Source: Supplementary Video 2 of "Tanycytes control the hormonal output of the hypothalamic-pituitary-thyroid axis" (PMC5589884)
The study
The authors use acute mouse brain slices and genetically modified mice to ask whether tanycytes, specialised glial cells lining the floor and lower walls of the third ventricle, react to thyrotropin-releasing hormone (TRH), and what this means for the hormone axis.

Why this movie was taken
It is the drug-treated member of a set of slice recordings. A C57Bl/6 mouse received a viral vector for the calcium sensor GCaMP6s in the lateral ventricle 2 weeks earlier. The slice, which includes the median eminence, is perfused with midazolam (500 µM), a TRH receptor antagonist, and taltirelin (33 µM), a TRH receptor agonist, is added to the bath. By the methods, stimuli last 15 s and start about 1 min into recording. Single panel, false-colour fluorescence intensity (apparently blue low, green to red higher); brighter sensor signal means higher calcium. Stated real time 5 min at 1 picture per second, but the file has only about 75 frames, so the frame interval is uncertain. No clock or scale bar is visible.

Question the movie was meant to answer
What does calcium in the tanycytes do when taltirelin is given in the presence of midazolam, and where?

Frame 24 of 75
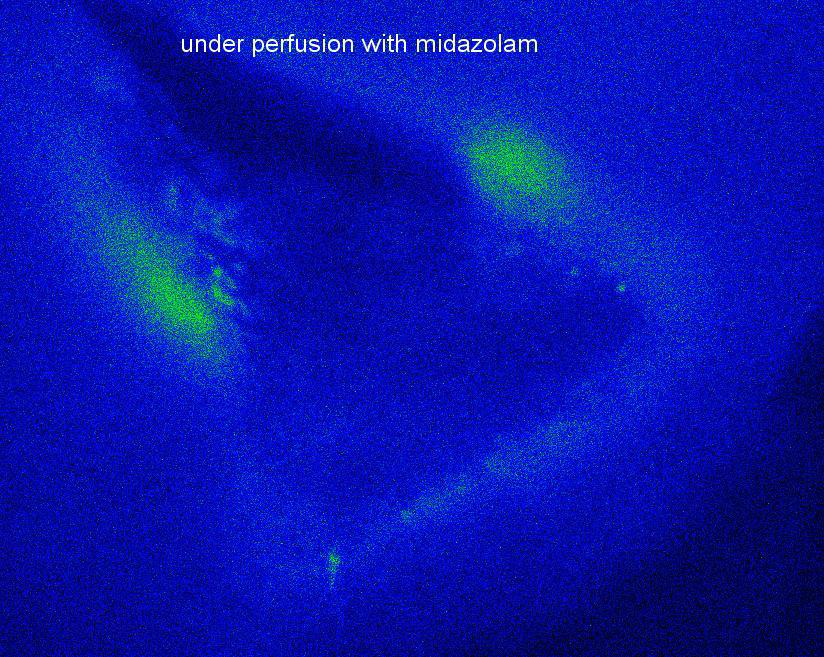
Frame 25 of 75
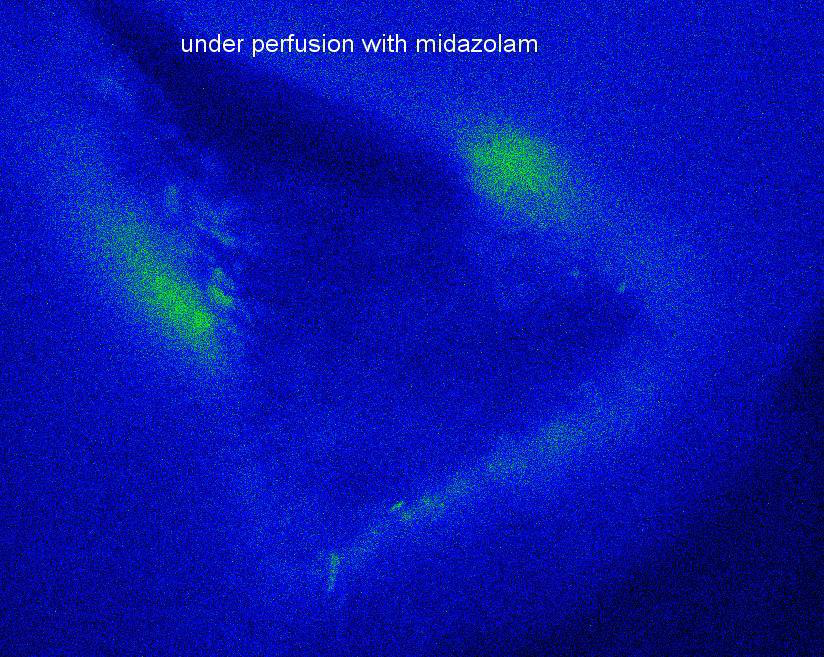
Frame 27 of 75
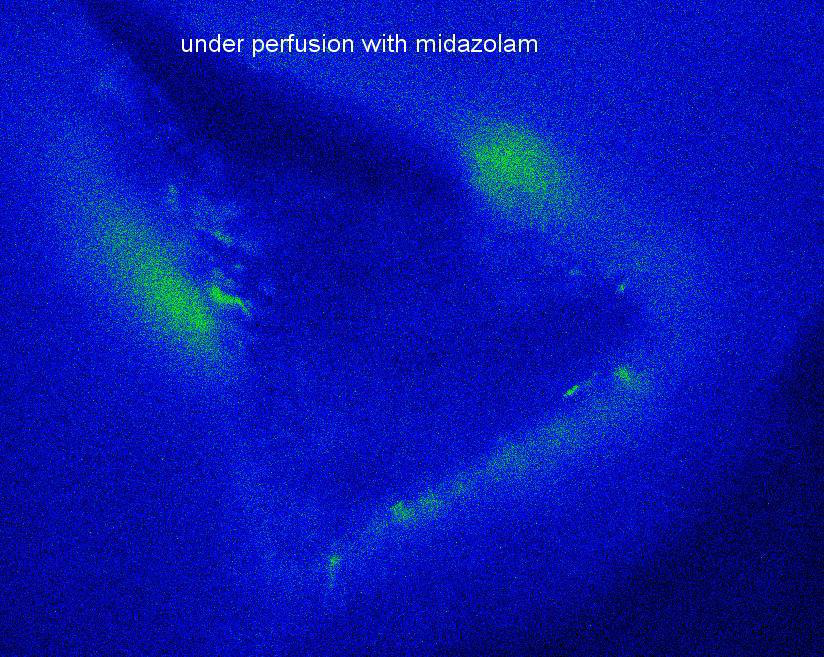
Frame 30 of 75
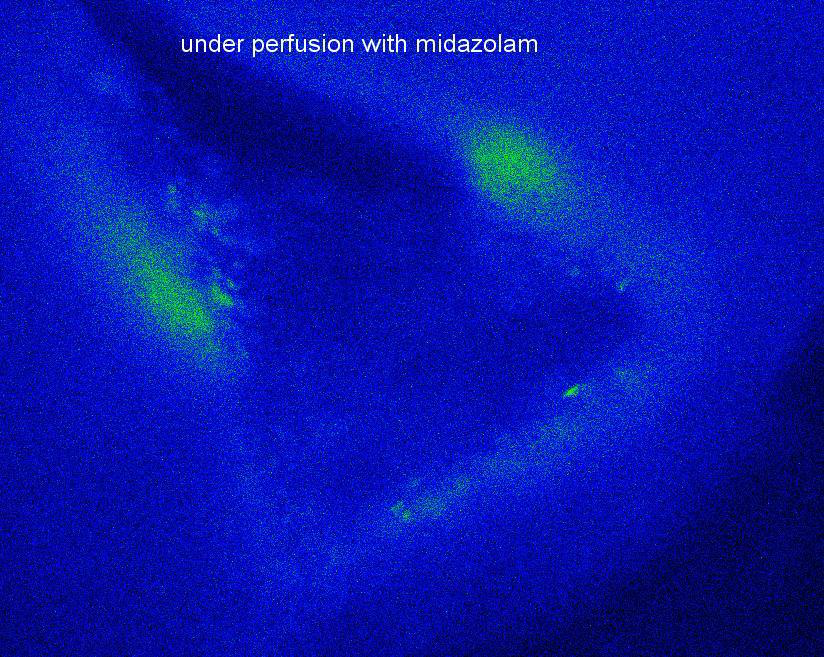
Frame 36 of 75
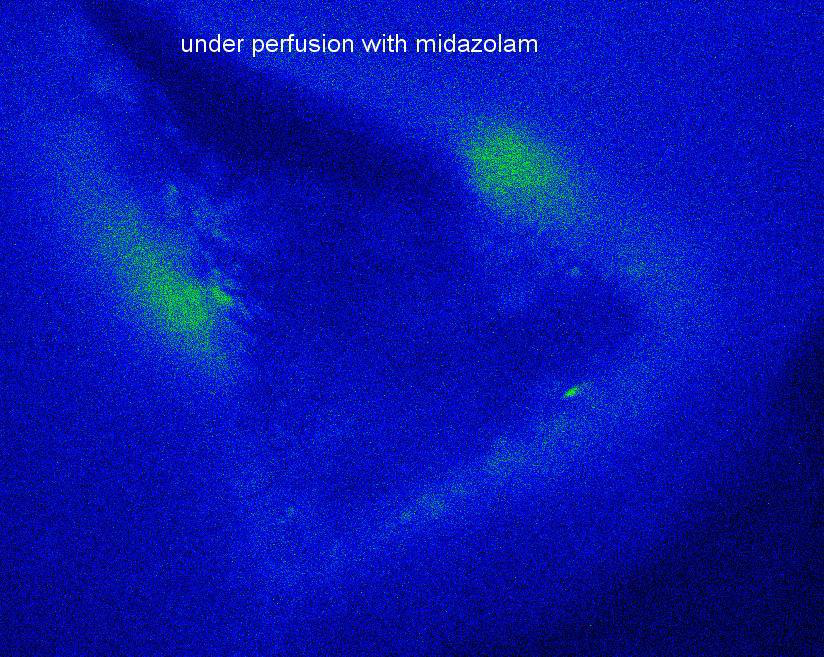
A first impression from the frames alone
Receptor block leaves a late, weak rise along the whole floor. The frames show a flat floor through the taltirelin label (frames 16-20) and up to frame 22. All stretches then step up together from frame 24, level off at frames 26-28 and decline to near baseline by about frame 39. By the notes, the paired recordings of this slice start at frames 20-21 and are about ten times larger in fluorescence. Simple down-scaling would reduce the size but not delay the onset. Inference: with most receptors occupied, IP3 may take longer to reach the store-release threshold, or taltirelin may slowly displace midazolam. Slower drug delivery in this run would also fit.

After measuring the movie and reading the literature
Blocked tanycytes respond later, weaker and more briefly
In one brain slice, with a blocker of the TRH receptor present, a TRH mimic was followed by a calcium rise along the floor of the third ventricle that was about 8% of normal size, began roughly ten seconds later and ended sooner; the cause was not tested.

The tests that would settle the cause (vehicle pulse under midazolam, dye, dose steps, timing without the receptor) do not exist for this recording. What follows is one midazolam pulse in one slice, against two control pulses.

Tanycytes of the median eminence floor raise their calcium when the TRH receptor is stimulated. With the receptor antagonist midazolam present, the floor is flat at frames 21-23, climbs from frame 24 and peaks at frame 27, 18 times the baseline scatter, while reference tissue stays flat. The difference map outlines the floor and the tissue beneath it. Before midazolam and after washout the same floor responds from frame 21, to over 300 units. This movie is displayed about 1.4 times brighter, so the true reduction is near twelvefold.

Small size does not explain the lateness: a shrunken control in this movie's noise was called at frame 21 or 22 in 5,000 of 5,000 simulations. Half-rise is later than in both controls in 38 of 38 tiles. The delay is about 10 s, if frames are 4 s apart. The response also ends early, with half-fall at frame 35 against 41 and 42, while its peak is on time. It is narrower, not a delayed copy. It is not perfectly uniform: decay runs from left to right, and the leftmost stretch has a separate early event.

A narrower response is what a surmountable block does to a drug pulse that rises and falls. A potency shift alone fits far better than scaling with a lag (53.5 against 185.5). Three results limit this. The model rises too early at frames 22-23, where a fixed output threshold does better though it fits worse overall. A weaker delivered dose fits as well as block, and a late weak dose slightly better (56.2 and 47.8); control reproducibility and preserved ATP responses make a 20-fold under-delivery unlikely but do not exclude it. And this movie's peak, 1.13, resembles the roughly 1.1 plotted for receptor knockouts, so the residual rise is not proven to need the receptor; the knockout heat map shows none by eye.

The paper reports reversible inhibition by peak height, with no midazolam trace and no timing in the parts read. Dose-dependent size and duration of such signals is known elsewhere. I judge it a correct observation with a probably ordinary explanation. The first reader's IP3 threshold and delivery ideas remain open; slow displacement is less likely.

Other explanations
1. Threshold downstream of the receptor (IP3/store release; the first reader's main idea): about 15%. For: 'control minus a fixed threshold, rescaled', without any lag, gives 0, 0, 2.4 at frames 21-23, closer to the data than the potency shift. Against: its overall fit is worse (RMS 2.5 against 2.0) and it ends too early. Not separable here.
2. Drug delivered late and/or weakly in this run: about 13%. For: midazolam was pumped into the flow, the label is at fixed frames and marks no arrival, late+weak fits well (47.8). Against: it needs about 20- to 30-fold less drug; late plus short at similar strength fits worse (106.5); the two control pulses agree to 0.2 frame; ATP was as effective under midazolam in the paper's group data (n = 10).
3. Rise not carried by TRHR1 (vehicle or flow effect, other midazolam target): about 10%. For: peak F/F0 resembles knockout values. Against: the same floor-only territory as the control response, none in the knockout heat map.
4. Slow displacement of midazolam by taltirelin: about 4%. It would tend to prolong, not shorten (inference).
5. Motion, focus, bleaching or display artefact: about 3%. Floor only, flat reference, no shift.
6. Small signal only looking late: under 2% (0 of 5,000 simulations as late as frame 24).

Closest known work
Nearest in experiment: PMC5589884 (opened): same recordings; reversible block by peak height; no timing.
Nearest in principle: PMC8885521 (opened): bath carbachol at three doses in HEK-293 cells; amplitude dose-dependent, time course longer at higher doses, latency of seconds partly perfusion; lithium enhancement of a muscarinic current shortens latency. Differs: other receptor and cells, no antagonist.
What is left as new: only the timing (late start, unchanged peak, early end) of the residual floor response under midazolam, in 1 slice.
Others opened (passages only): PMC11720743, astrocyte calcium to low and high noradrenaline, no antagonist delay in the passages read; PMC3466466, taltirelin pharmacology, no latency; PMC5681271, tanycyte amino-acid responses; PMC6603095, review, no midazolam passage; PMC2774619 and PMC4873523, no antagonist latency found.
Not opened: PMC10952559 and PMC5627017, receptor response kinetics with antagonists.
General knowledge, not tested here: low receptor occupancy lengthens Gq calcium latency.

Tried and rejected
Rejected: pure scaling (0 of 5,000 simulated onsets at frame 24; cost 201.3) and scaling plus lag (185.5); late plus shorter pulse (106.5).
Not rejected: weaker dose without antagonist (56.2), late plus weak dose (47.8), output threshold (RMS 2.4-2.5).
Uninformative: motion as a drug-arrival marker; tile amplitude against latency, r = -0.27.
My first model comparison gave rivals unequal parameters and was replaced by checks. Model parameters are loosely constrained and the drug profile is inferred. Ten searches found no paper on midazolam and the timing of a TRH-receptor response.

